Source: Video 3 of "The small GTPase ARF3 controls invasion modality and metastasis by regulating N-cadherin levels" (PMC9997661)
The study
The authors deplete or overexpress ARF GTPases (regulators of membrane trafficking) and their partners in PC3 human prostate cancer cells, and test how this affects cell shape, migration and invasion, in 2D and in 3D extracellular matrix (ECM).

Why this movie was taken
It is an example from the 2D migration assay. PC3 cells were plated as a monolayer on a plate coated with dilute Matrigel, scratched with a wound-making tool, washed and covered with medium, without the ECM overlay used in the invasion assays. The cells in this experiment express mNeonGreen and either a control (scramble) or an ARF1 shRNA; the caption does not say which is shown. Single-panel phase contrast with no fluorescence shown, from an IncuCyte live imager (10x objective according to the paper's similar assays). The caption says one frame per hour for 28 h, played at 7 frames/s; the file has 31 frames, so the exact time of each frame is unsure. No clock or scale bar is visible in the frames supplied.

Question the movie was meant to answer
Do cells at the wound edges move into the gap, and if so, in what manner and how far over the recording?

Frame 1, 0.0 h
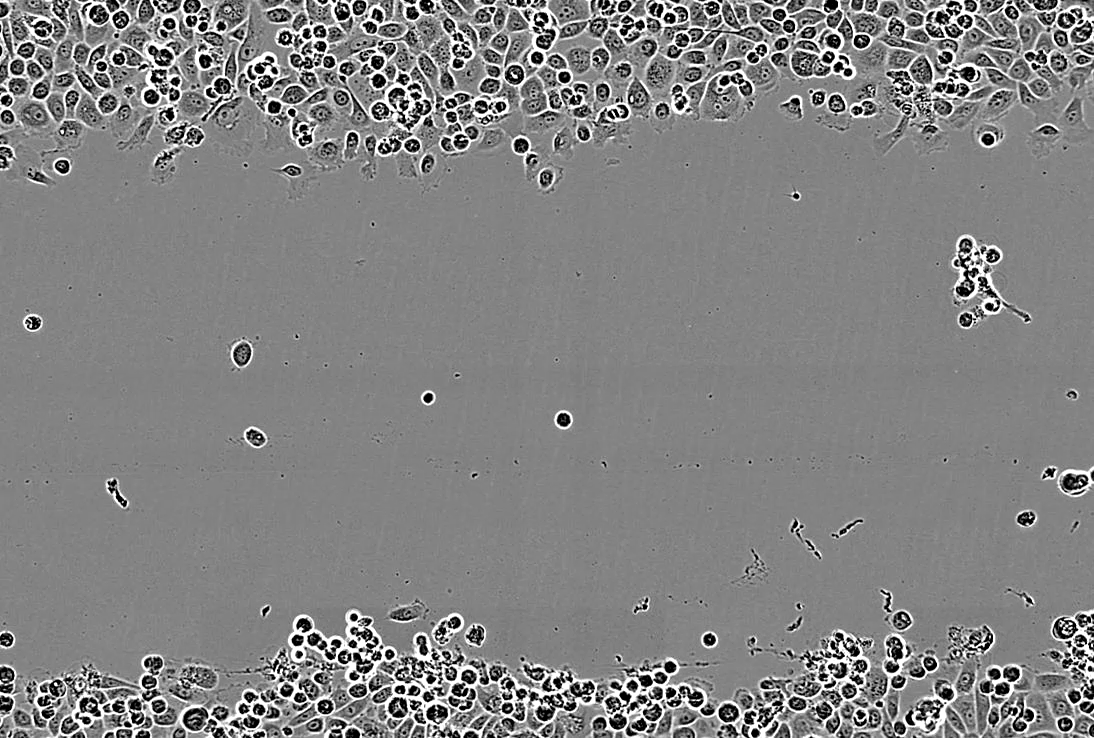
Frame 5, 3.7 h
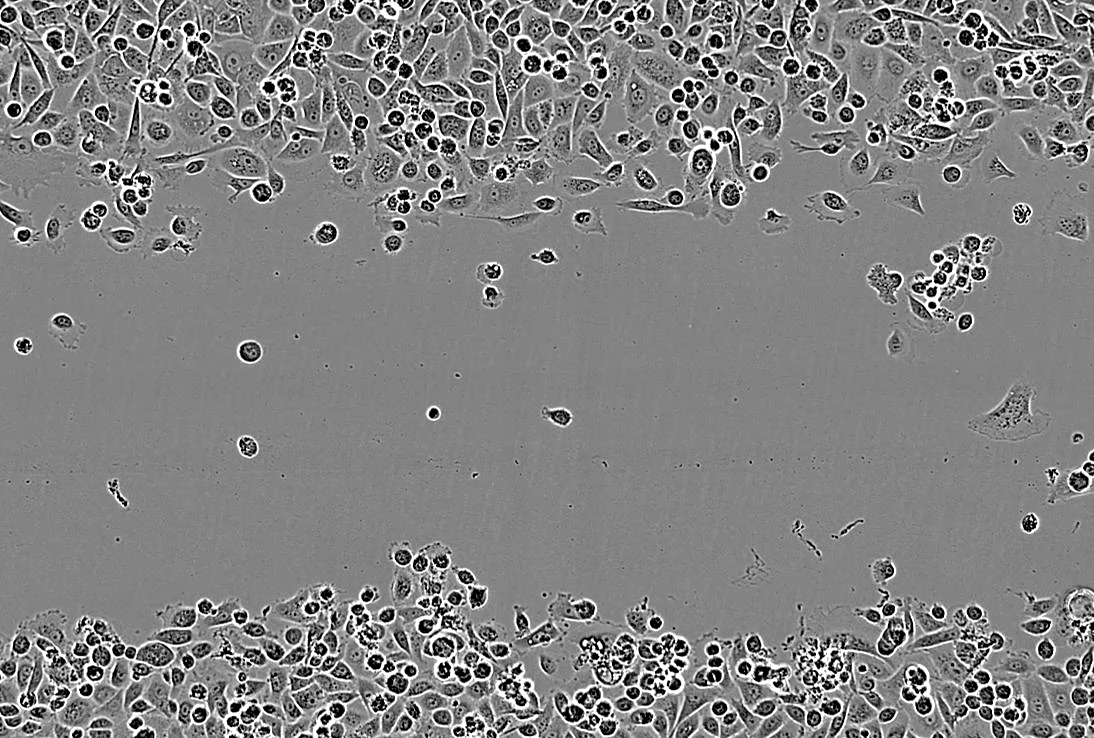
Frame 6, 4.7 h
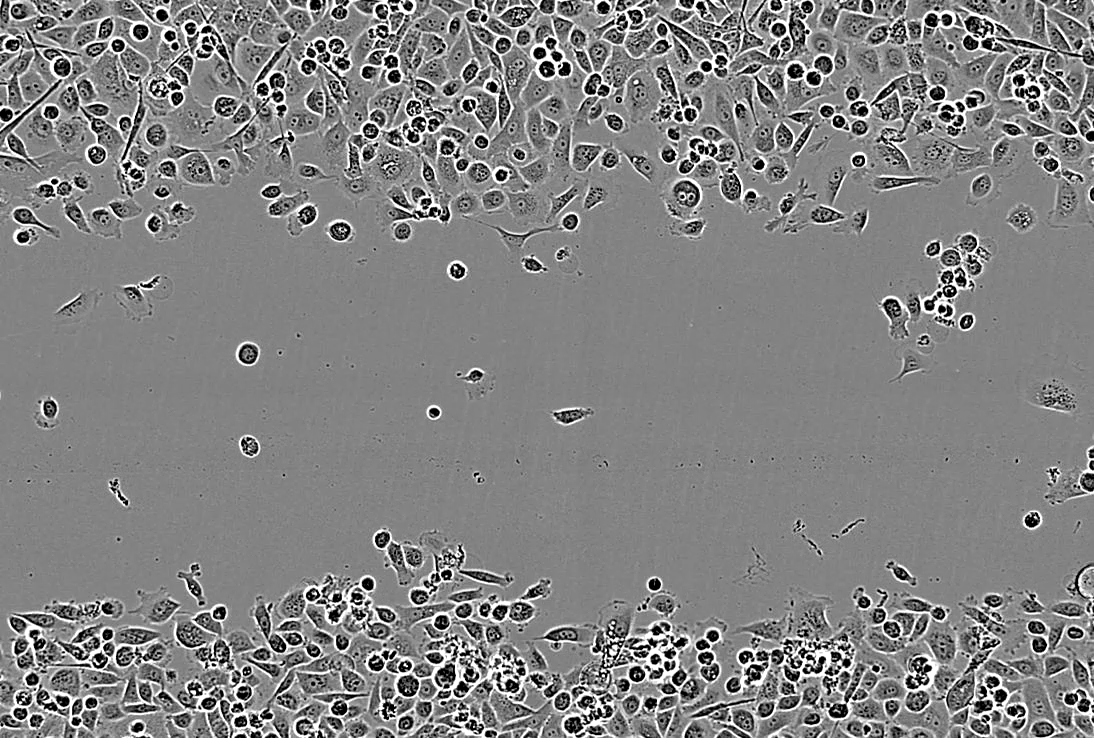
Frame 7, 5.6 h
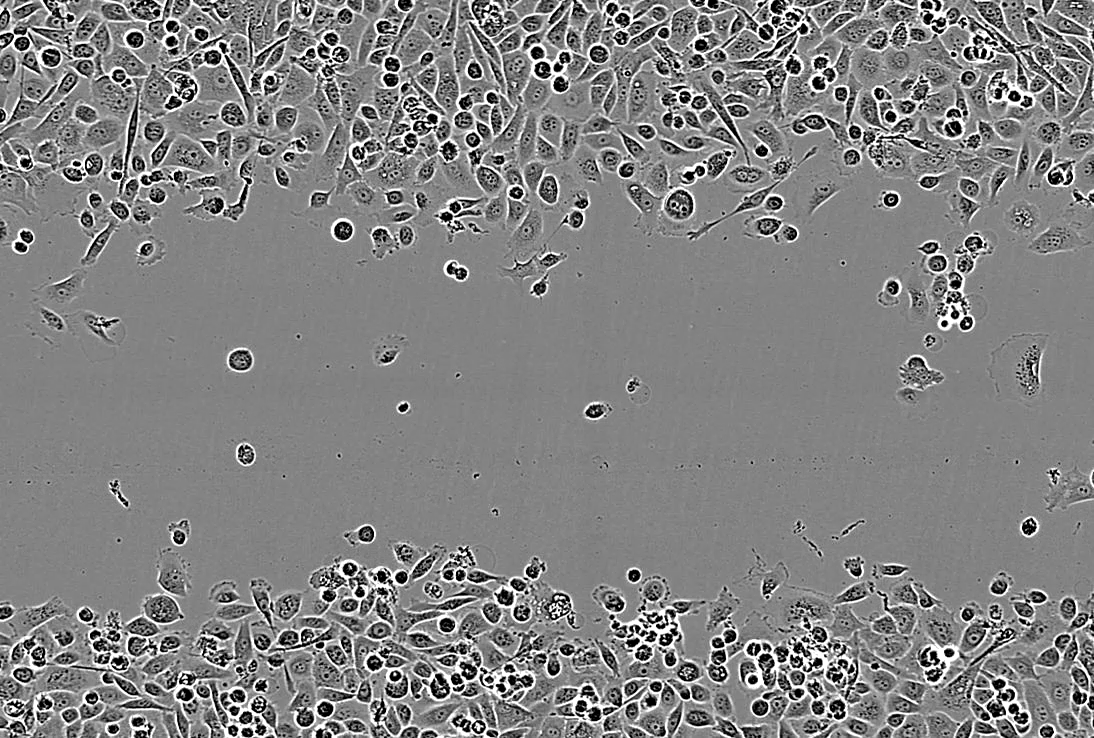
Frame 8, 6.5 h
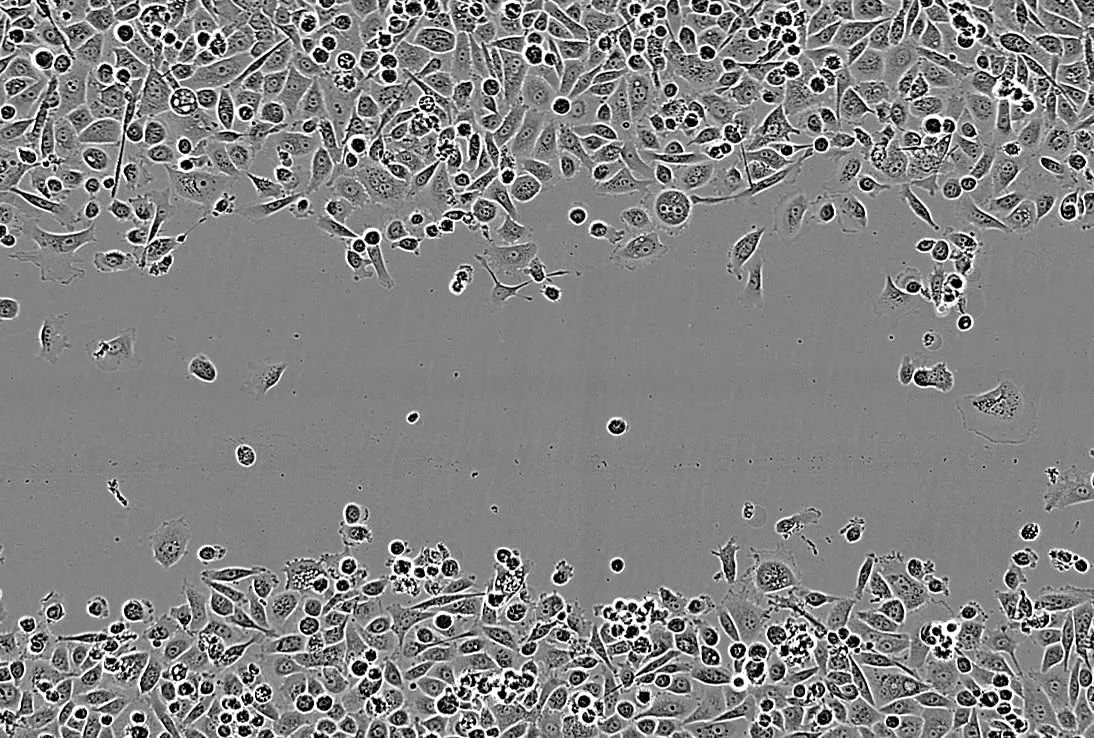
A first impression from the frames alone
A pre-existing line on the substrate sets where the lower front stops, where the last lane stays open, and where cells remain aligned after closure. Seen: a nearly straight row of specks crosses the open substrate at 0 h, before any cell is there. Around 13-15 h the lower front reaches this level across most of its width. Its cells then stretch end to end along it and gain very little until about 18-20 h, while the upper front keeps advancing. The last open lane lies just on the gap side of this line. At 26-28 h, after near closure, the tightest band of parallel spindle cells still lies at about the same level. Cells meeting from two sides would be expected to align where they meet, but this level was marked before they arrived. Known: cells align along grooves, ridges and adhesion boundaries (contact guidance). Inference: the wound tool scored the Matrigel or plastic, so part of the upper-lower difference comes from the substrate rather than from motility. That would bias a closure measurement comparing control and ARF1-depleted wells. Guidance is leaky, because some cells cross.

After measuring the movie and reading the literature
A pre-marked line stalls one wound edge
In one scratch-wound movie, the lower sheet of cancer cells slows for several hours and straightens close to a faint line of specks that was on the dish before any cell arrived, which suggests, from this single well, that the scratched surface rather than the cells held it back.

What cannot be tested comes first: there is one 2D well, no image of the matrix or of surface relief, and no insert-made gap. Cause is therefore inferred.

After a scratch, PC3 cells walk into the gap from both sides. In this well (1 of 1) one of the two fronts stalls where the dish was already marked. At the first frame, specks form a nearly straight row across the lower gap, far denser than shuffled specks give. They jitter together with loose debris, so they are on the dish and not the camera. The lower sheet advances about 13 px per frame until some 30-35 px from the row, then slows to about a quarter of that; at frames 16-18, 52-56% of its width lies at the row. It dwells there longer than lower down in 14 of 15 image blocks. Its edge sharpens to 12-17 px while the upper edge is mostly over 80 px wide, and cells lie along it. A blind search for the line where the front dwells longest lands 4 px below the specks at mid-width.

Not everything fits. The front's tilt matches its own starting edge better than the specks, local wiggles are not followed, and a single straight line fits it clearly better than earlier fronts only at frame 17. Straight edges also occur near the start in another movie. The barrier leaks: two thirds of columns are bridged by frame 22.

The likeliest reading is a scored line or coating edge that slows crossing and guides cells. The main rival is contact with cells from above. Where more than 60 px lay free ahead, the front still advanced far less than lower down (22 bin-frames), which argues against it, though the sample is small. The late aligned band and last open lane are not evidence for the line, since the sheets' meeting seam lies at nearly the same level, and at frames 23 and 26 alignment was stronger away from the line.

V4 and V5 show no such line or mid-gap re-straightening, but carry an ECM overlay. The paper does not mention the line; its wound panels give whole-gap density only, and its 10 h readout precedes most of the stall, so bias in the ARF1 result is not shown.

Scratching is known to leave parallel grooves and damage matrix, and groove arrays slow sheets. This is one live example of that kind: an assay warning, not new biology.

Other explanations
(a) Slowing by contact with cells from above, or ordinary merging of fronts, with a chance match to the line: about 17%. For: stray cells cover 0.23-0.33 of the band 10-40 px above the line in frames 16-18; most stalled bins have some object within 60 px. Against: stalled bins with free space do not advance faster; edge is sharp.
(b) Supracellular tension or an actin cable straightening the edge, keeping its starting tilt: about 5%. For: front slope equals starting slope. Against: the edge was ragged in between, and sharpens only at this level.
(c) Imaging or compression artefact: about 1%. Diffuse dark bands near this level occur in all three movies, but specks move with debris and the front position is seen in cells.
(d) Intrinsic slowing of the lower sheet: about 2%. Advance is steady until about 30 px from the line.
Late alignment only: seam alignment is an equal contender.

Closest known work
PMC6718675 (opened), nearest: AFM shows scratching raises relief from 40 nm to 160-250 nm with grooves parallel to the scratch, and says plate damage may affect migration; the returned passage then begins a qualification ('However, this level of variation i...') that was cut off. It did not, in what I read, show a front halting at a line. PMC5618285 (opened): designed micro-groove arrays slow a lens epithelial sheet crossing them at least six-fold and align actin; differs in cell type and in being an array. PMC3857040 (opened): scratching can damage the underlying ECM. PMC11032384, PMC10514857, PMC10464081 (opened at keyword passages): nothing on a front stalling at a scored line in those passages. PMC12731330 (abstract only): lists ECM damage as a limitation. Left as new: a live example of one front stalling at one pre-existing line in one well.

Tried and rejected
First front segmentation (connected components) failed when fronts touched, frames 13-14 and 16 onward; replaced by first 25-px empty run. Front values after about frame 21 rest on under half of columns and are not used. Isolated cells near the line were too few to test whether upper cells stop there. A sensor-fixed line was rejected. The claim that front and speck line share the same tilt was dropped after the blind search. V5's short speck row is not used as a repeat.

